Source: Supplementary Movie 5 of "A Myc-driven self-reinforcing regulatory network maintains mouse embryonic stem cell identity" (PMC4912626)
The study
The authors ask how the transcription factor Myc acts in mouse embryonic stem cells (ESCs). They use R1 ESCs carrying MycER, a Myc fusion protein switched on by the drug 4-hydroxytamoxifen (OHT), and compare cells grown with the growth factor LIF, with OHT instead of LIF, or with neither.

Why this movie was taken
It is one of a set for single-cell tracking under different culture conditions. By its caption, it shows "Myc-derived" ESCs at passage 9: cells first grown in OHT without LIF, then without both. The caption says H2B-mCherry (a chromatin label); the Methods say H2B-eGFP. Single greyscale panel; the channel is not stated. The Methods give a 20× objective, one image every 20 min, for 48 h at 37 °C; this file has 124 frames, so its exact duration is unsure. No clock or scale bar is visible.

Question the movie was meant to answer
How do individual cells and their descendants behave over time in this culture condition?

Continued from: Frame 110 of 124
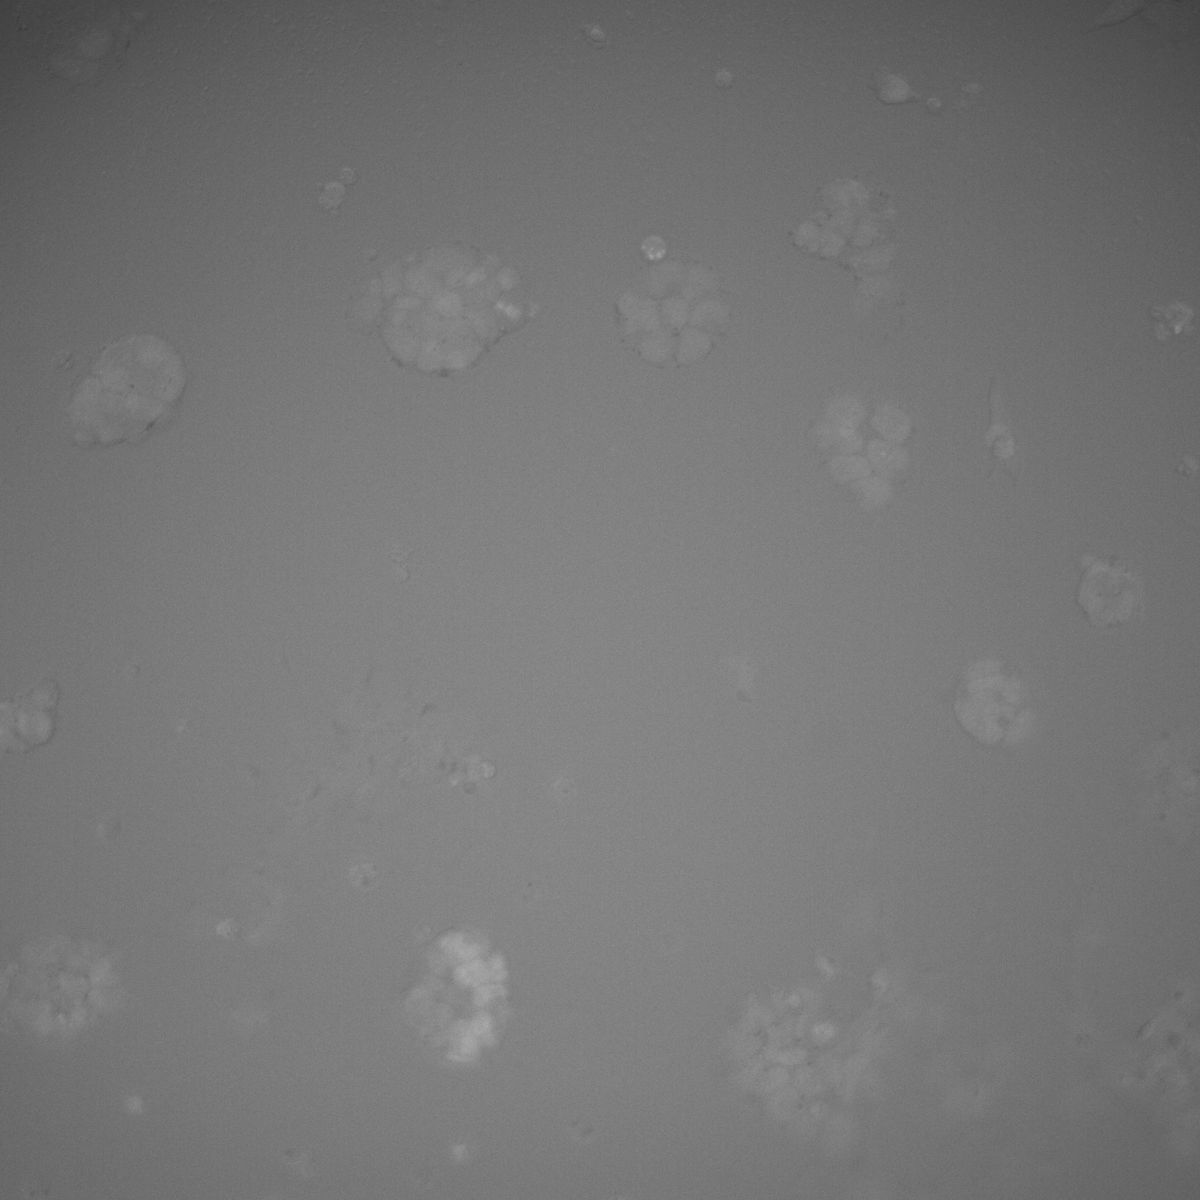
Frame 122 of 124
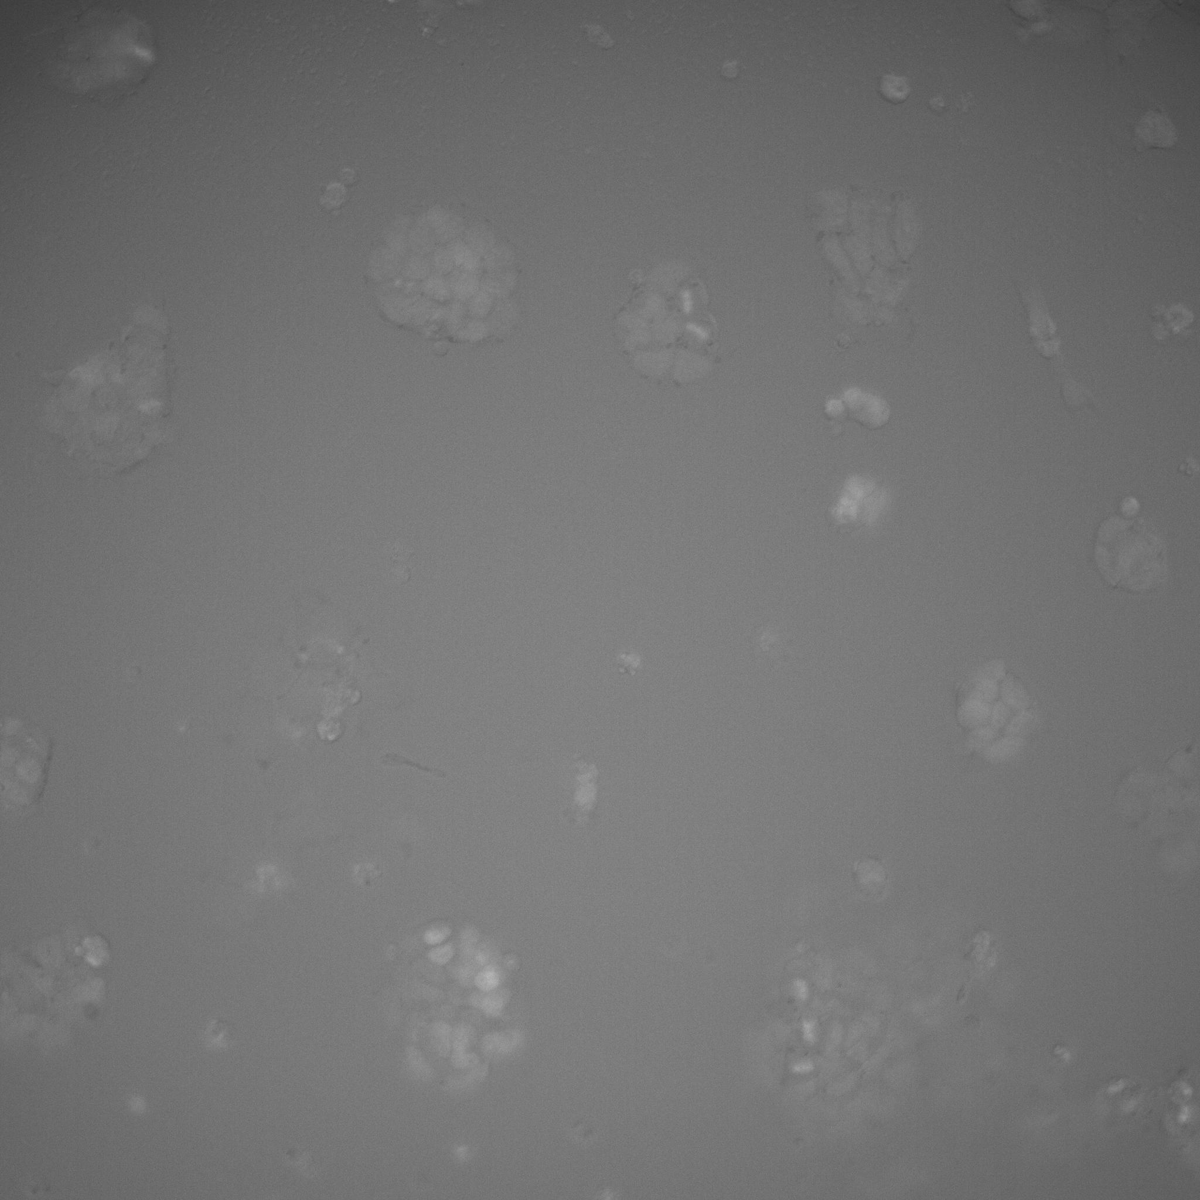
The right-hand family has entered another near-synchronous round of mitosis, after rounds near frames 22, 53–56 and 84–90. The first plate appeared at frame 117, two of its roughly six cells carry bars at 118, and others round up by 120, about 33 intervals after the last round began (11 h at 20 min each). Cycling therefore still shows no clear slowing in the survivors. As cells round, the cluster splits into two clumps, probably because mitotic tension overcomes weak contacts; earlier families rejoined afterwards.

The bright lower-left family went through its own burst: several cells condensed, held plates or separated between frames 112 and 116, and one late plate at 117–120 gave two nuclei by 121. Division is clustered within each family, but the two families are not in step. The lower-right colony held several condensed or plate-like nuclei at 116, and the upper-central rosette now holds two non-parallel bars, favouring two metaphases.

Elsewhere, the upper-left colony lost its smooth outline and spread, while cells of the upper-right colony elongated side by side. This could be dynamic adhesion or early differentiation; shape cannot decide. The lower-left flattened patch has gathered small round bodies, perhaps blebs or dying cells.

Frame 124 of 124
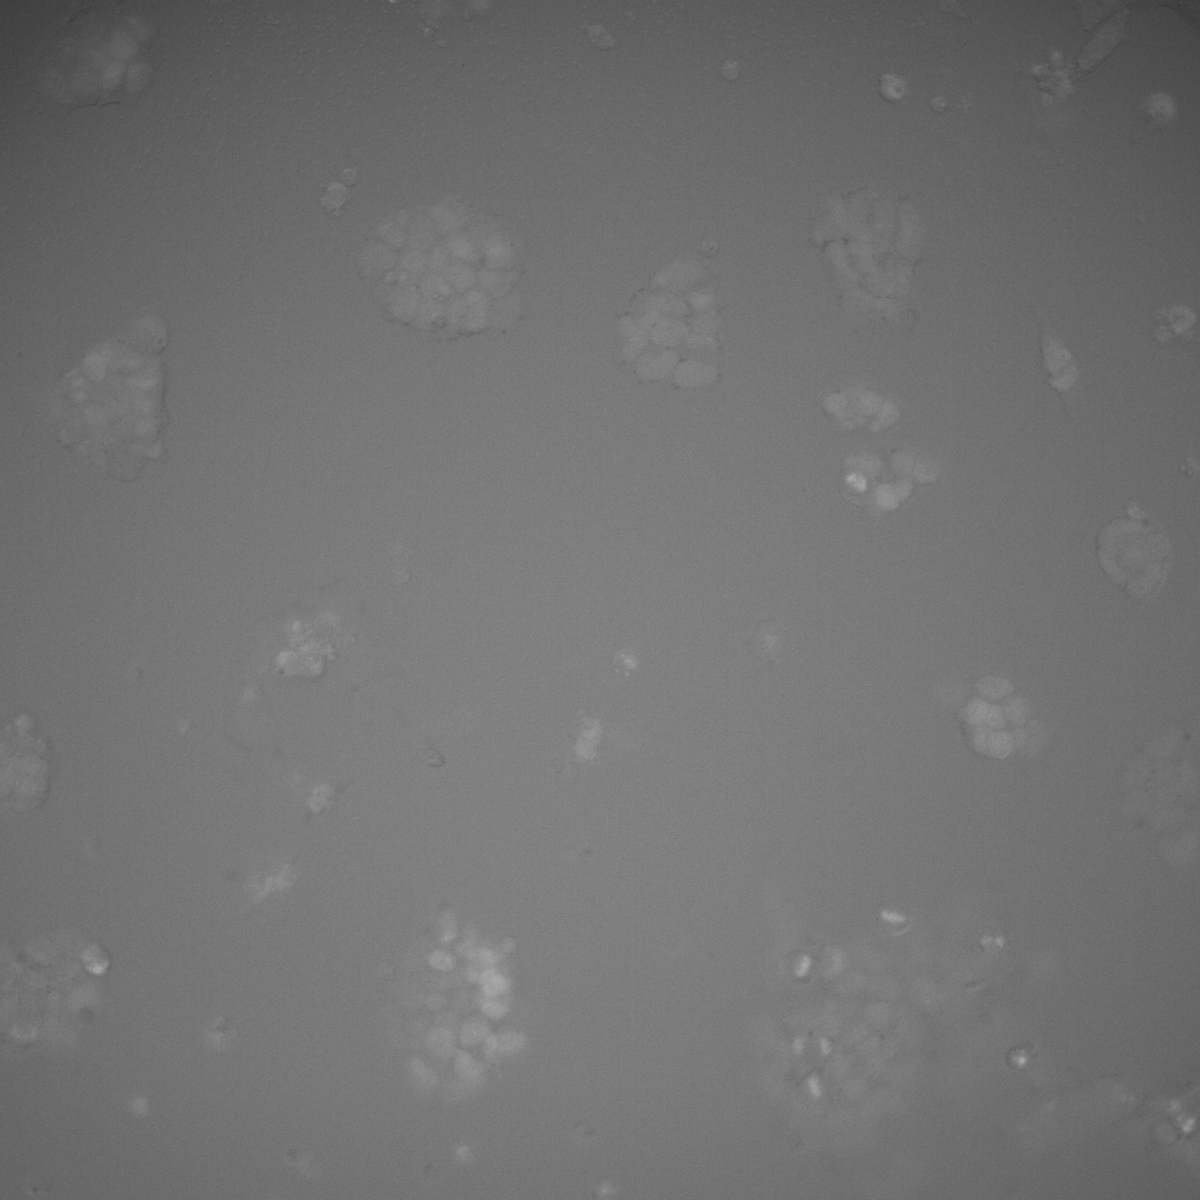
The cells end the recording still dividing, with no LIF or OHT. In the upper-central rosette, the two chromatin bars of frame 122 have given way to dim nuclei packed together, so both cells probably completed mitosis within about two intervals and their chromatin decondensed. In the large lower-right colony, one plate held through frame 123, then became two parallel bars by 124, separated at right angles to the plate as spindle forces require in anaphase. Two neighbours still carry single plates, and a rounded cell above the colony has a bar that appeared at 123. Divisions here are clustered but staggered.

Most of the right-hand family has dimmed and broadened, suggesting mitotic exit, with one condensed straggler; its two clumps have not yet rejoined. The flattened lower-left patch has contracted into a bright granular cluster, where mitotic rounding and death cannot be told apart.

Repeated division and colony growth fit a self-sustaining state after transient Myc activation, but pluripotency would need marker or differentiation tests.

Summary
These mouse ESCs, cultured without LIF or OHT, built colonies through repeated division, cell-cell adhesion and uneven survival. They began as mostly rounded, isolated cells. Some drifted while others attached, and one founder had produced two touching daughters by frame 5 (about 1.3 h at 20 min per frame). By frame 21 (about 7 h), several more founders had divided, while others showed apoptosis-like fragmentation, including two that were probably newborn sisters. From frame 37 (about 12 h), many sisters stayed together, probably through E-cadherin, which binds ESCs into tight colonies in other cultures [PMC1762325].

Families then cycled quickly. The left-of-centre daughters re-entered mitosis by frame 53 (about 17 h). The right-hand family began rounds near frames 22, 53, 84 and 117, giving three intervals of 31–33 frames (10–11 h), although it lost at least one cell to condensation between 100 and 110. By about frame 67 (22 h), separate families were fusing. Colonies flattened, rounded, split and rejoined as adhesion and cortical tension shifted. Flattened cells also kept dividing, with plates at 67–71 and an anaphase at 103. By frame 124 (about 41 h), most surviving families were multicellular and some cells were still in mitosis, while several loners had died.

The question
Partly answered. Individual cells divide, keep many daughters in contact and pass rapid cycling to their descendants, while other cells die, some inside families and at least one soon after a clear metaphase plate (frames 82–84). The right-hand family went through four rounds with no clear slowing. The cycle is close to the 11–14 h reported for ESCs in serum and LIF [PMC6541595], and in the companion LIF movie one sister pair re-entered mitosis after a similar 31 frames. But that paper also found faster cycling as ESCs left the ground state, so speed alone does not separate self-renewal from early differentiation. Early drift and later fusion make several lineages uncertain, so I cannot give survival or cycle-time distributions. There is no never-activated control and no pluripotency marker. The movie therefore fits self-renewal after transient Myc activation without proving it or showing that Myc caused it. This recording is not the same as the one captioned LIF passage 9, which supports reading it as the Myc-derived condition, but the condition still rests on the caption.

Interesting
1. Relatives divided in clusters for four rounds in the right-hand family, and the bright lower-left family had its own burst at frames 112–116, out of step with it. Inherited cell-cycle regulators or a shared local environment could explain this; sister ESC cycle times are strongly correlated elsewhere [PMC6541595]. I am confident of the clustering, but not of its cause. Tracking many families with a FUCCI reporter, and separating sisters after birth, would test it.

2. The flattened lower-left cells rounded around chromatin bars at frames 67, 70 and 103, divided, then spread again. Spreading and substrate adhesion increase when ESCs differentiate after LIF withdrawal [PMC3898852], so these may be early differentiating cells that still cycle, or simply more adherent ESCs. Cycling is fairly certain; identity is unknown. Live Nanog or Rex1 reporters, or end-point staining, would distinguish these.

3. Death took several forms. Isolated cells fragmented, families and colonies shed condensed cells, and one lone cell collapsed within two frames of a clear metaphase plate; another may have died in mitosis at frames 21–23. Contact may support survival, or unhealthy cells may fail to form contacts, but members of touching families also died and one loner spread into a spindle by frame 110. Confidence in a contact effect is low. Caspase reporters at varied plating density, with E-cadherin blocking and ROCK inhibition, would test it, and a spindle or DNA-damage reporter would test mitotic death.

